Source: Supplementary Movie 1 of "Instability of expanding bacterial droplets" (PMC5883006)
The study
The authors place a magnetized nickel particle (30–40 µm radius) in a pendant drop of concentrated, swimming Bacillus subtilis, spin it with a rotating horizontal magnetic field, then stop the rotation. They study how the bacteria behave when their density is very uneven in space.

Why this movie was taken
It is one of a set made at different rotation frequencies; this one is listed as 160 Hz. It is a single grey-scale panel without labels, apparently bright-field (strain 1085, about 2 × 10^10 bacteria per cm³; not stated for this file). There is no fluorescent marker: in such images the paper reads darker areas as denser in bacteria and brighter areas as more dilute. The particle rests at the bottom of the drop, held by capillary forces. No clock or scale bar is visible in the first and last frames, and frame interval and the moments when rotation starts and stops are not given. About half of the 570 frames are repeats.

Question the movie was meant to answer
How are the bacteria distributed around the particle, and does this change over time when its rotation is stopped?

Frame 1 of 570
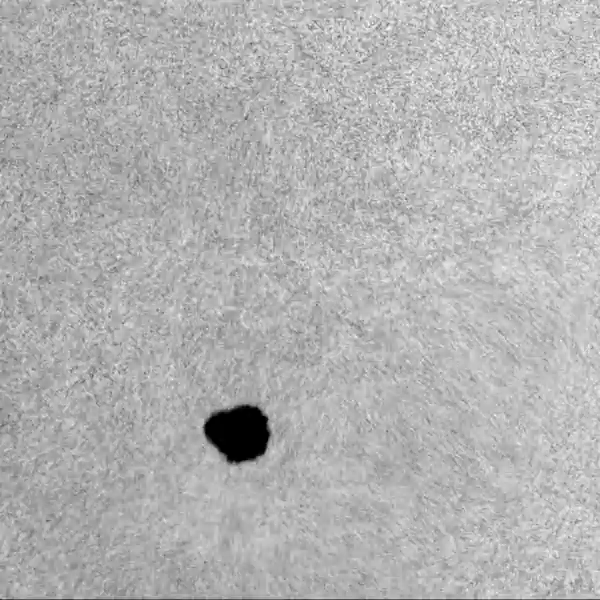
The system is a crowded suspension of *Bacillus subtilis*, rods a few micrometres long that rotate bundles of flagella to swim, spending proton motive force maintained mainly by oxygen respiration. Each cell pushes fluid out fore and aft, and in other dense suspensions these flows, together with steric contacts, align neighbours into short-lived jets and swirls. The opaque nickel particle is the mechanical perturbation: spinning, it should shear the fluid, turning the rods and biasing where they swim, so density could become uneven. Stopping it removes the imposed flow and asks what the bacteria's own motility does with any gradient left behind.

At this moment the bacteria still fill the drop fairly evenly. Their fine, grainy texture reaches right up to the particle, with no distinctly dark accumulation or bright depleted zone around it; the broad, gentle shading could come from lighting or the drop's curvature as easily as from density. On one side of the particle the texture is drawn into roughly parallel oblique streaks, suggesting locally aligned cells, either through collective swimming or an early imposed flow. The particle's edge is sharp, but one frame cannot show whether it is turning. Probably this is the near-uniform starting state, before any strong redistribution.

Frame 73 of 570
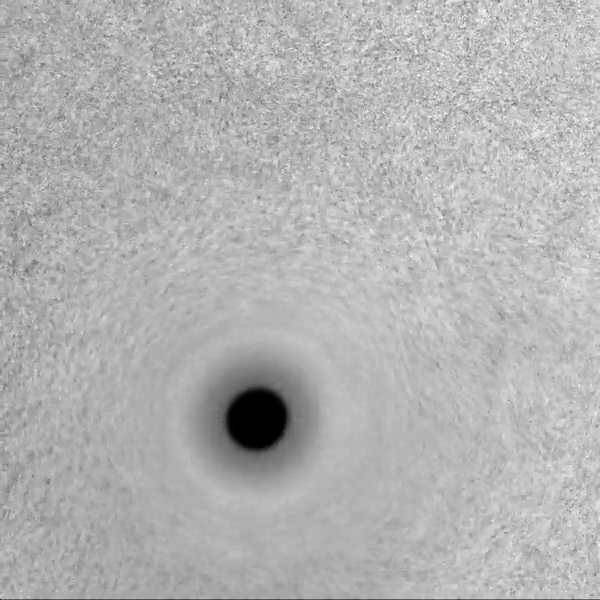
The bacteria are now being gathered around the particle, against the spreading that random swimming would cause. The particle began to spin near frame 15: its irregular outline, which kept its orientation until then, became a blurred circle within one frame, and the surrounding texture was drawn into concentric arcs. A broad, faint dark halo was visible within about five frames and then became darker and more sharply bounded. Only near the end does a faint paler ring appear outside it, so the first cells were probably drawn from a wide area rather than from that ring alone.

Around slower spinning particles (2–40 Hz), this strain aligns with the circular flow. Because the streamlines curve, most swimmers spiral outward and leave a depleted zone, while a minority become trapped at the particle; dead cells stay evenly spread (PMC4814579). Here trapping is conspicuous from the start, perhaps because the suspension is denser and the spin faster. Secondary flow could also carry cells inward, and flow alignment or surface curvature may alter the shading. The loss of grain near the particle is mostly motion blur, not absence of cells.

Because the particle was not turning at the start, the earlier oblique streaks more likely reflected collective swimming than imposed flow.

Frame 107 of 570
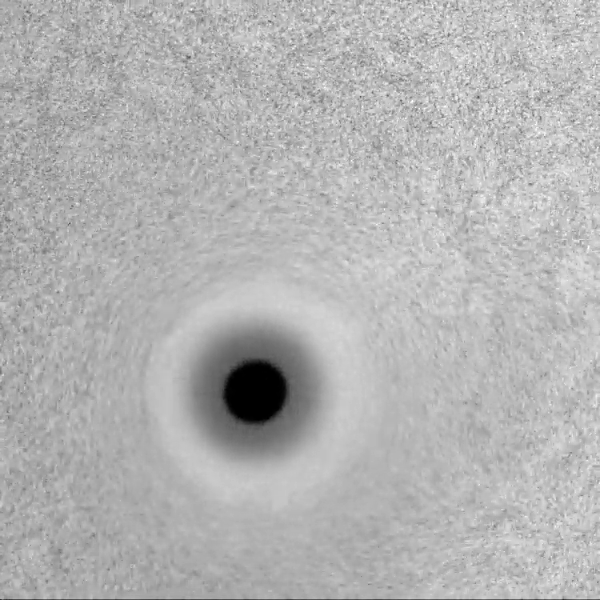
The bacteria are still accumulating around the spinning particle. The dense halo grows about a third darker next to the particle and slightly wider, to about two particle radii, while its soft outward fade becomes a fuller dark zone with a steeper edge. The surrounding dilute belt broadens and brightens in step, and the density it loses is similar in size to what the halo gains. Transfer from belt to halo is therefore plausible, but outward expulsion of swimmers by the curved flow, as seen around slower particles (PMC4814579), could empty the belt as well. Gradual growth under continued rotation favours redistribution over surface curvature, which should settle soon after spin-up, although an optical contribution remains possible.

The particle drifts by nearly its own radius and the halo and belt stay centred on it, so this pattern is probably maintained by the local flow rather than being a fixed deposit. Trapping by the flow around the particle and inward secondary flow both remain plausible for the halo; the images do not separate them. Farther out, the bacteria keep their grainy texture, so the strong redistribution remains local.

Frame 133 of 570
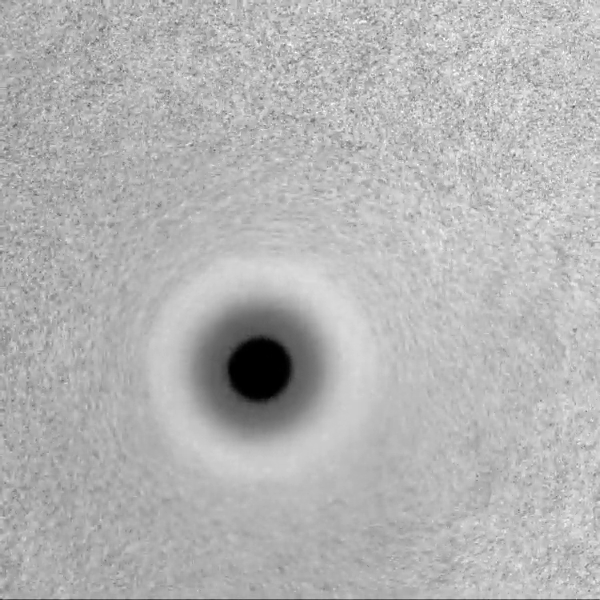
The bacteria continue to accumulate at almost the earlier pace, although the halo's outer limit has settled close to two particle radii. Next to the particle the halo darkens by roughly another sixth, so cells are packing into a zone whose size is largely set. The surrounding belt brightens and its outer edge moves outward slightly; its overall deficit grows by nearly half. A fixed radius with rising contrast suggests that the imposed flow sets the boundary while capture still exceeds escape: the halo is filling, not yet balanced.

The particle is still spinning, with its outline blurred to a circle and concentric streaks beyond the belt. It drifts by most of its own radius and the halo stays centred and nearly round, again supporting continuous maintenance by flow. No plumes or breaks cross the halo's edge, so if the packed bacteria push outward by swimming, the rotation still contains them. Flow trapping and secondary flow remain unresolved as the cause of the halo, and inward transfer and outward expulsion as the cause of the belt.

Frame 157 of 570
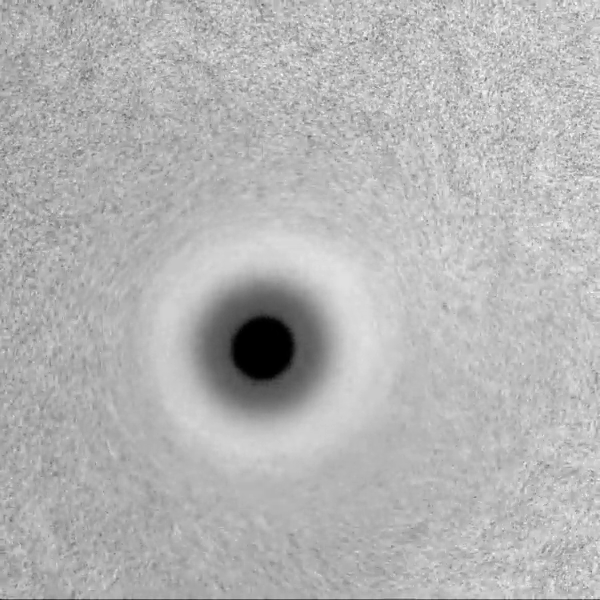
The dense halo has a steady size but is still filling. The packed bacteria keep their smooth, round boundary at about two particle radii, while the zone next to the particle darkens by a further eighth or so, only a little more slowly than before. The dilute belt spreads farther out, and its overall deficit grows by about a quarter. Cells are therefore still being removed from the belt faster than swimmers from the surrounding suspension refill it.

Where those cells go is only partly clear. Many probably pack more tightly into the halo, which gains darkness as the belt loses it. Others may be expelled outward by the curved flow or sit hidden beneath the opaque particle. Very dark regions also under-report added cells, so the two changes cannot be matched exactly. Secondary flow could widen the belt too, by carrying dilute fluid outward.

The particle still spins and drifts by over half its radius with the halo centred on it, and no bacterial plumes cross the edge, so rotation continues to contain the dense population.

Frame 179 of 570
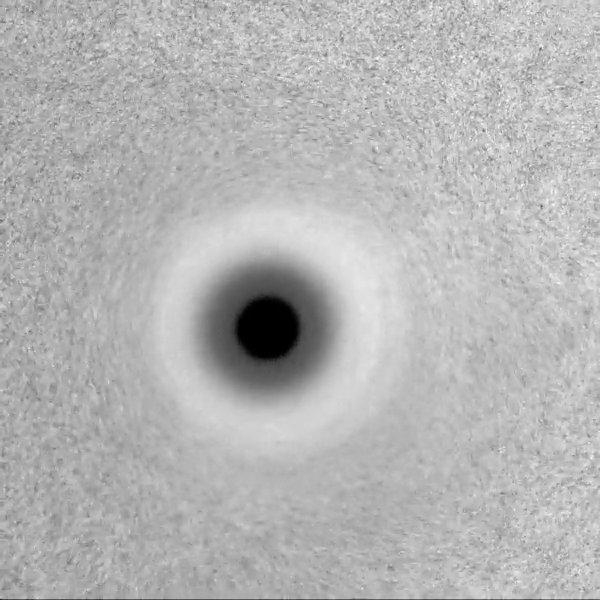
The bacteria are still packing into the halo, so the system has not yet reached a driven steady state. The halo ends at about two particle radii as before, but next to the particle it darkens by about another tenth. The dilute belt brightens a little and widens slightly, with its overall deficit growing by about a sixth. Capture is slowing only gradually, and probably still exceeds escape. Swimmers may cross between belt and halo in both directions, although individual cells cannot be followed through the motion blur.

The particle still spins, its edge smeared to a near circle, and drifts by roughly two-thirds of its radius with halo and belt centred on it. The redistribution therefore keeps pace with the moving flow. The halo's edge stays smooth and round, with no bacterial jets breaking out. Imposed shear probably overrides collective alignment there, but crowding could also have slowed swimming by depleting oxygen. Only stopping the rotation would show whether the packed cells remain vigorous.

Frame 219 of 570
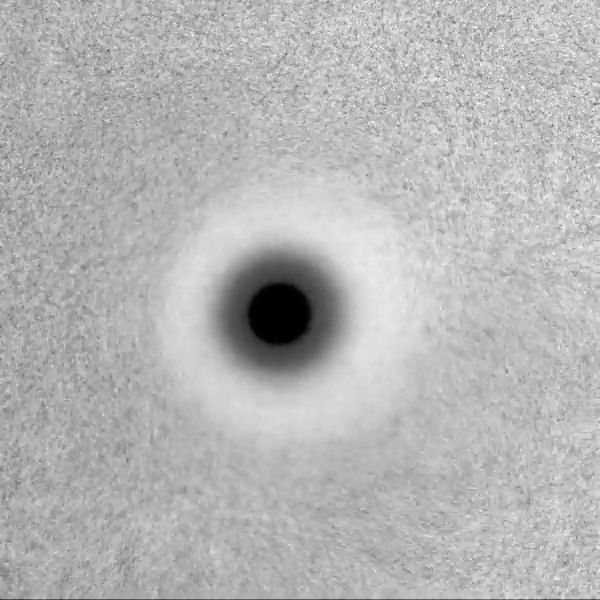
The dense population compacts and then stops darkening under continued rotation. Next to the particle the halo darkens by a further seventh, levelling off near the end, while its edge draws in slightly, from about 2.1 to 2.0 particle radii. Its total darkness peaks early in the interval and then falls by several per cent, so cells are probably being rearranged closer to the particle with little or no further net gain. The dilute belt keeps brightening and spreading, more on one flank than the other, and its deficit grows by over a quarter.

The belt is therefore losing cells that the visible halo does not gain. Outward expulsion of swimmers by the curved flow, known around slower spinning particles (PMC4814579), would explain this; cells hidden under the particle, or saturation of darkness in the packed zone, could also contribute. Secondary flow could widen the belt on its own.

The particle drifts by about half its radius and the halo stays centred on it, whereas the uneven outer belt may partly reflect slower refilling of regions it has passed. The halo's edge remains round and free of bacterial plumes, so the imposed flow still appears to hold the dense population against its own swimming.

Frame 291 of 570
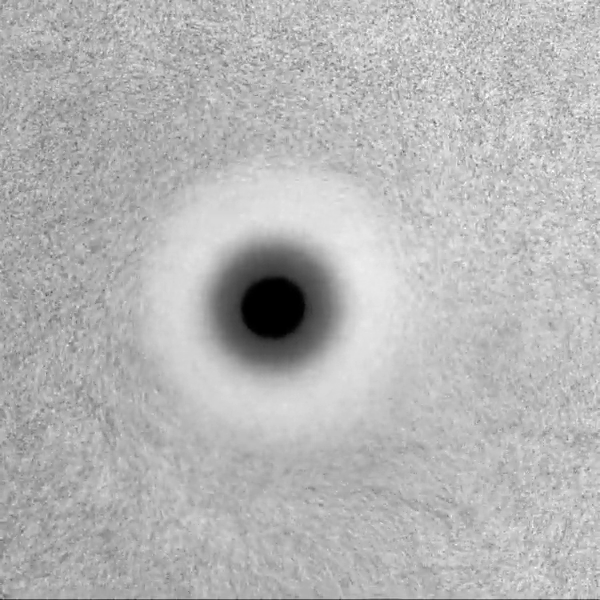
The halo has reached a driven balance: over this longer interval the packed bacteria neither darken nor spread, and the compacted, round edge near two particle radii is kept. The dilute belt lags behind. It brightens for about the first half and its outer edge still creeps outward by a few per cent, so its deficit grows by roughly a seventh while the halo gains almost nothing. Cells leaving the belt are therefore probably going outward, or are hidden by the particle, rather than adding to the visible halo.

This persistence suggests that capture by the rotating flow is nearly matched by escape through swimming, rather than that cells have stopped moving, although exchange cannot be seen directly. The particle, still spinning, drifts by only about a third of its radius, and the halo stays centred on it. Beyond the belt the bacteria keep their grainy texture, with curved streaks on one side that could reflect imposed shear or collective swimming. No dense jets break out, so rotation still contains the packed population.

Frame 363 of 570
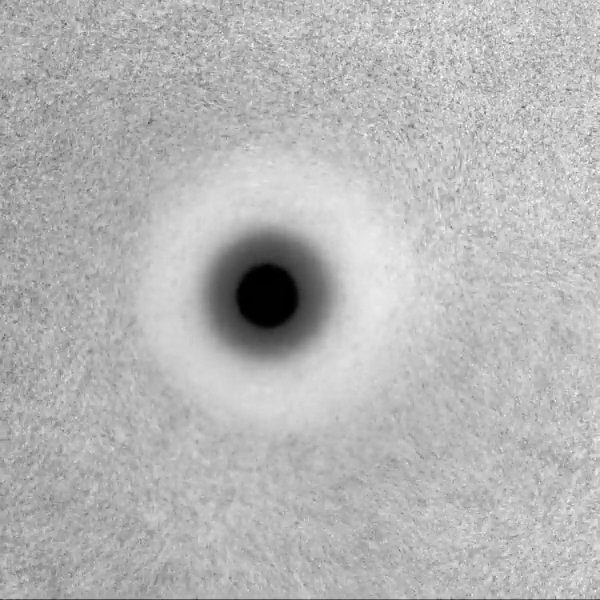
The packed bacteria hold their driven balance: the dense halo keeps its darkness, its round edge and its limit near two particle radii. The belt, however, slowly changes shape. Its inner part, just outside the halo, loses about a seventh of its extra brightness, while its outer edge moves outward by about three per cent, unevenly between flanks. Cells are probably seeping back into the inner belt, from the halo or from outside, as the outer margin is still being thinned. The belt's total deficit rises only slightly, so net removal is nearly over.

The belt's outer edge stays diffuse and grainy, and that is probably where swimmers mix in from outside; the halo's edge is smoother, as expected if the rotating flow confines it. The particle is still turning, since its slightly irregular outline appears in different orientations, and the halo follows its drift of less than half a radius. No dense jets cross the boundary, so the packed cells' ability to spread by swimming remains untested while rotation continues.

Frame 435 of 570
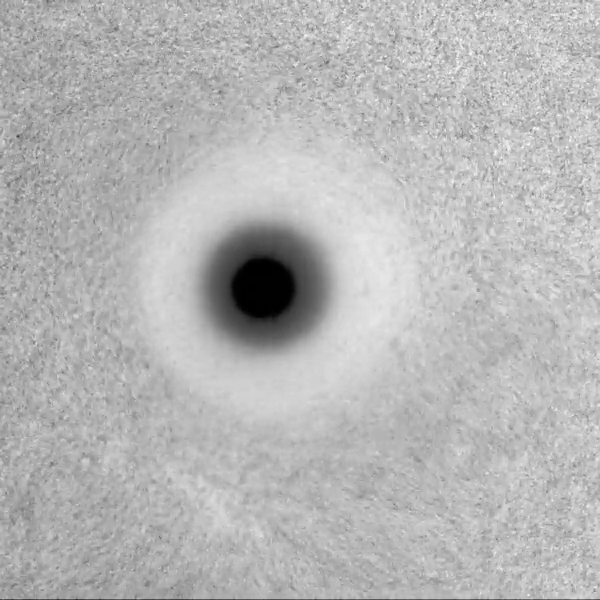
The bacteria around the particle keep their driven balance: the halo does not change in darkness or width, and the belt changes only slightly, its inner part losing a little more of its brightness while its overall deficit holds nearly constant. Net removal of cells has therefore almost stopped. The particle's slightly irregular outline still appears in different orientations, so rotation continues, and the halo follows its drift of about a quarter radius. No dense jets break the halo's edge, so there is still no test of how the packed cells spread.

The surrounding suspension is less static. About seven particle radii away, beyond the belt on one flank, a pale oblique streak emerges and gradually brightens over the second half of the interval. Because it persists while the grain around it keeps changing, it is probably a locally dilute or differently aligned region. Collective swimming could draw out such a band, or secondary flow could bring dilute fluid there; surface shape could also contribute. It does not visibly connect to the belt, so I would not call it escape from the depleted zone.

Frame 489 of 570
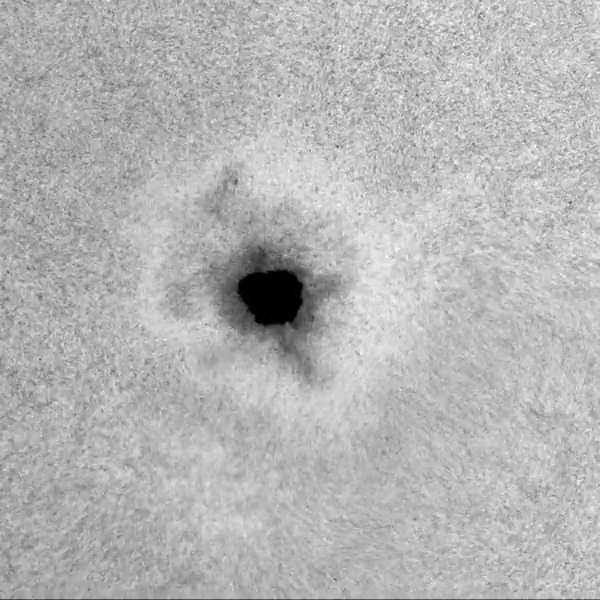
The packed bacteria are breaking out collectively now that the rotation has stopped. The particle's blurred circle gives way to a sharp, irregular outline, and the halo at first stays nearly round while its edge turns grainy. It then splits unevenly into dense plumes. One emerges early and reaches about four particle radii before thinning and losing its dense link to the halo, while others extend in different directions, including a later one on roughly the opposite side. The halo shrinks and pales, and the belt's inner part fills with cells.

Viscosity should damp the imposed flow within milliseconds at this scale, so the plumes are probably powered by swimming. Independent swimmers should blur the edge evenly, whereas these crowded cells probably align locally and drive jets that carry neighbours outward. Shear may have left them aligned around the particle, an arrangement prone to buckling, but orientation is not resolved.

The halo outlasting the rotation confirms real accumulation rather than surface curvature, and its rapid breakup argues against severe oxygen-limited immobility.

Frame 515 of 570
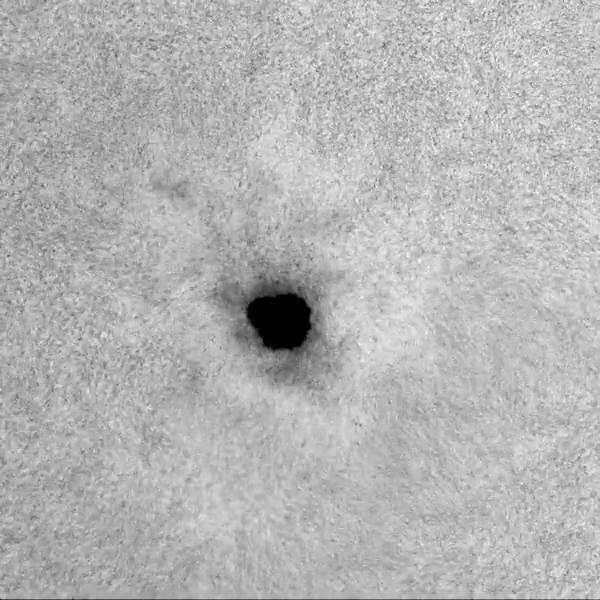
The bacteria are shifting from concentrated outbreak to mixing, with the accumulation dispersing into the formerly depleted belt. The dense plumes lose contrast and blur together: the flank plume fades, and the late one shortens into a broad, pale patch beside the particle. The belt turns grainier and its limits become hard to trace, its deficit falling by nearly half as cells from the halo, and probably swimmers from outside, fill it.

One detached patch, a remnant of the early plume, is carried mainly sideways by nearly two particle radii and outward by less than one, then almost stops as it thins. It ends about five and a half radii from the particle, partly because the particle itself moves away. This suggests that swirling collective flows carry groups of cells, while individual swimming and reorientation blur them. No comparably strong new plume emerges, probably because the dense reservoir is being spent.

A weak dark fringe still surrounds the particle, so recovery is incomplete. The particle moves by nearly its own radius without appreciably turning; bacterial flows could push it, but it may also be settling along the drop's surface.

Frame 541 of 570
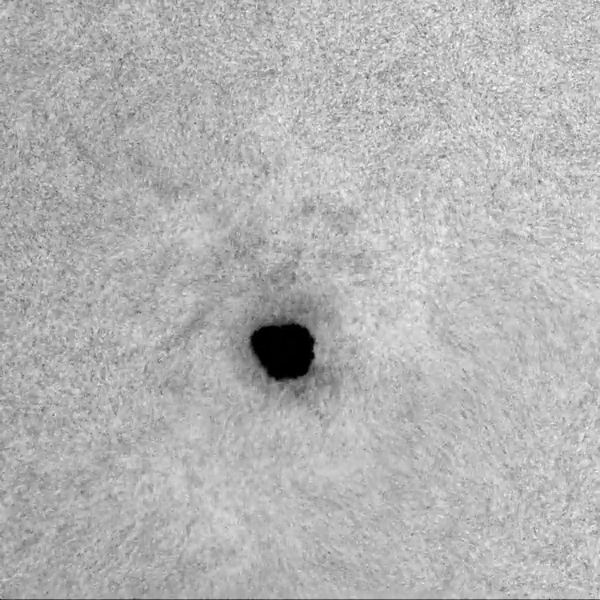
The bacteria are now mostly erasing the accumulation by mixing, as the concentrated jets give way to weak, patchy collective motion. The dark fringe around the particle thins and pales, most clearly on its flanks, and the surrounding belt looks closer to the outer suspension, though still slightly pale. The early plume's remnant no longer travels outward; it fades almost in place, as expected if cells swimming in different directions blur it. Another loose patch becomes distinct about four particle radii away, then weakens, and a short oblique streak forms on one flank, suggesting that neighbours still align locally.

The particle moves by about one radius without turning, steadily and in nearly one direction. That favours settling or a slow background flow over fluctuating bacterial pushes. Faint dense patches lie behind it, so some cells are probably left behind rather than swimming away. Unlike during rotation, the accumulation no longer fully follows the particle, supporting the view that imposed flow had maintained it.

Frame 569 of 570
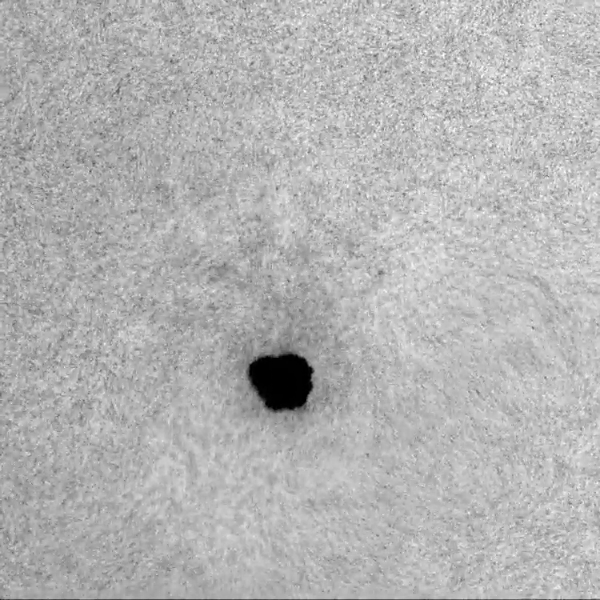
The bacteria have nearly erased the imposed accumulation, and their own swimming now dominates the pattern. The dark fringe fades to a trace around most of the particle. The dense patch ahead of it disperses first and the short oblique streak on its flank dissolves, while a broad, faint dense area persists behind it. No new plume emerges, probably because the remaining density contrast is too weak to feed one, so swimming in many directions blurs what is left.

Recovery is still incomplete: pale regions remain on some flanks, probably because larger dilute areas take longer to refill. Far out on one flank, roughly nine particle radii away, faint curved streaks sharpen into an arc. With the particle not turning, these probably reflect locally aligned cells in a collective swirl, so the suspension remains motile.

The particle again moves about one radius in the same direction at a steady pace, which further favours settling or slow background flow, and the residual dense cells lag behind it.

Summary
Swimming *B. subtilis* normally smooth out density differences, but a spinning particle overrides this. At frame 1 the cells fill the drop nearly evenly. Rotation begins near frame 15, a faint dense halo appears within about five frames, and by frame 73 a dilute belt begins to show outside it. Around slower spinning particles, the curved flow expels most swimmers and traps a minority at the particle, and dead cells stay evenly spread (PMC4814579). The same combination probably acts here, though inward secondary flow could contribute. The halo reaches about two particle radii by frames 107–133 but keeps darkening until about frame 215, drawing in slightly as it compacts. It then stays constant until rotation stops, while the belt keeps growing until about frame 363. The halo follows the drifting particle, so flow probably maintains it.

Rotation stops at about frame 455, with no immediate change in the halo's darkness. The packed bacteria then break out in uneven dense plumes, probably driven by collective swimming. Swirling flows and individual swimming blur these plumes from frame 515, leaving only faint density differences by frame 569. The frame interval is unknown, so I cannot give rates in real time.

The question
The movie answers it clearly for the overall pattern. During rotation, bacteria are concentrated in a round halo reaching about two particle radii, surrounded by a dilute belt (frames 133 and 291). After rotation stops, the distribution changes strongly: the halo breaks into separate plumes instead of widening evenly (frame 489), then disperses towards uniformity (frames 515–569). Recovery is nearly but not fully complete, with a faint dense area beside the particle and some pale regions remaining. The halo's darkness survives the stop, which shows real accumulation rather than an optical effect of the flow.

It answers only partly how this happens. Darkness in a projected view is not a calibrated cell count, and cell orientation, swimming speed and depth are unresolved. The companion 40 Hz movie shows a smaller, paler halo that fades without distinct plumes, while the 400 Hz one shows a wider, darker halo that breaks up unevenly. This suggests that break-up depends on how densely cells were packed, but single movies cannot establish it.

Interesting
1. Plumes emerge at different times and in different directions from an almost round halo (by frame 489). Local alignment may select which groups escape first. I am confident of the unevenness, less of its cause; the irregular particle could bias it, although a similarly irregular one at 40 Hz gives no plumes. Test: repeat stops with a smooth sphere at several halo densities, track sparsely labelled cells, and compare immotile mutants.

2. The halo stops gaining darkness by about frame 215, and the belt's deficit still grows by roughly a quarter by frame 363. Some belt cells may be expelled outward rather than captured. Confidence is moderate, because packed zones under-report added cells and the particle hides its centre. Test: confocal density profiles and photoactivated cells to measure exchange.

3. Packed bacteria disperse soon after rotation stops, suggesting that many stayed motile despite crowding. The particle also moves back towards its starting position (frames 489–569), leaving dense cells behind, so its wake may have helped mixing. Confidence is moderate for motility, low for the wake. Test: map oxygen and swimming speed, and stop rotation with the particle held fixed.

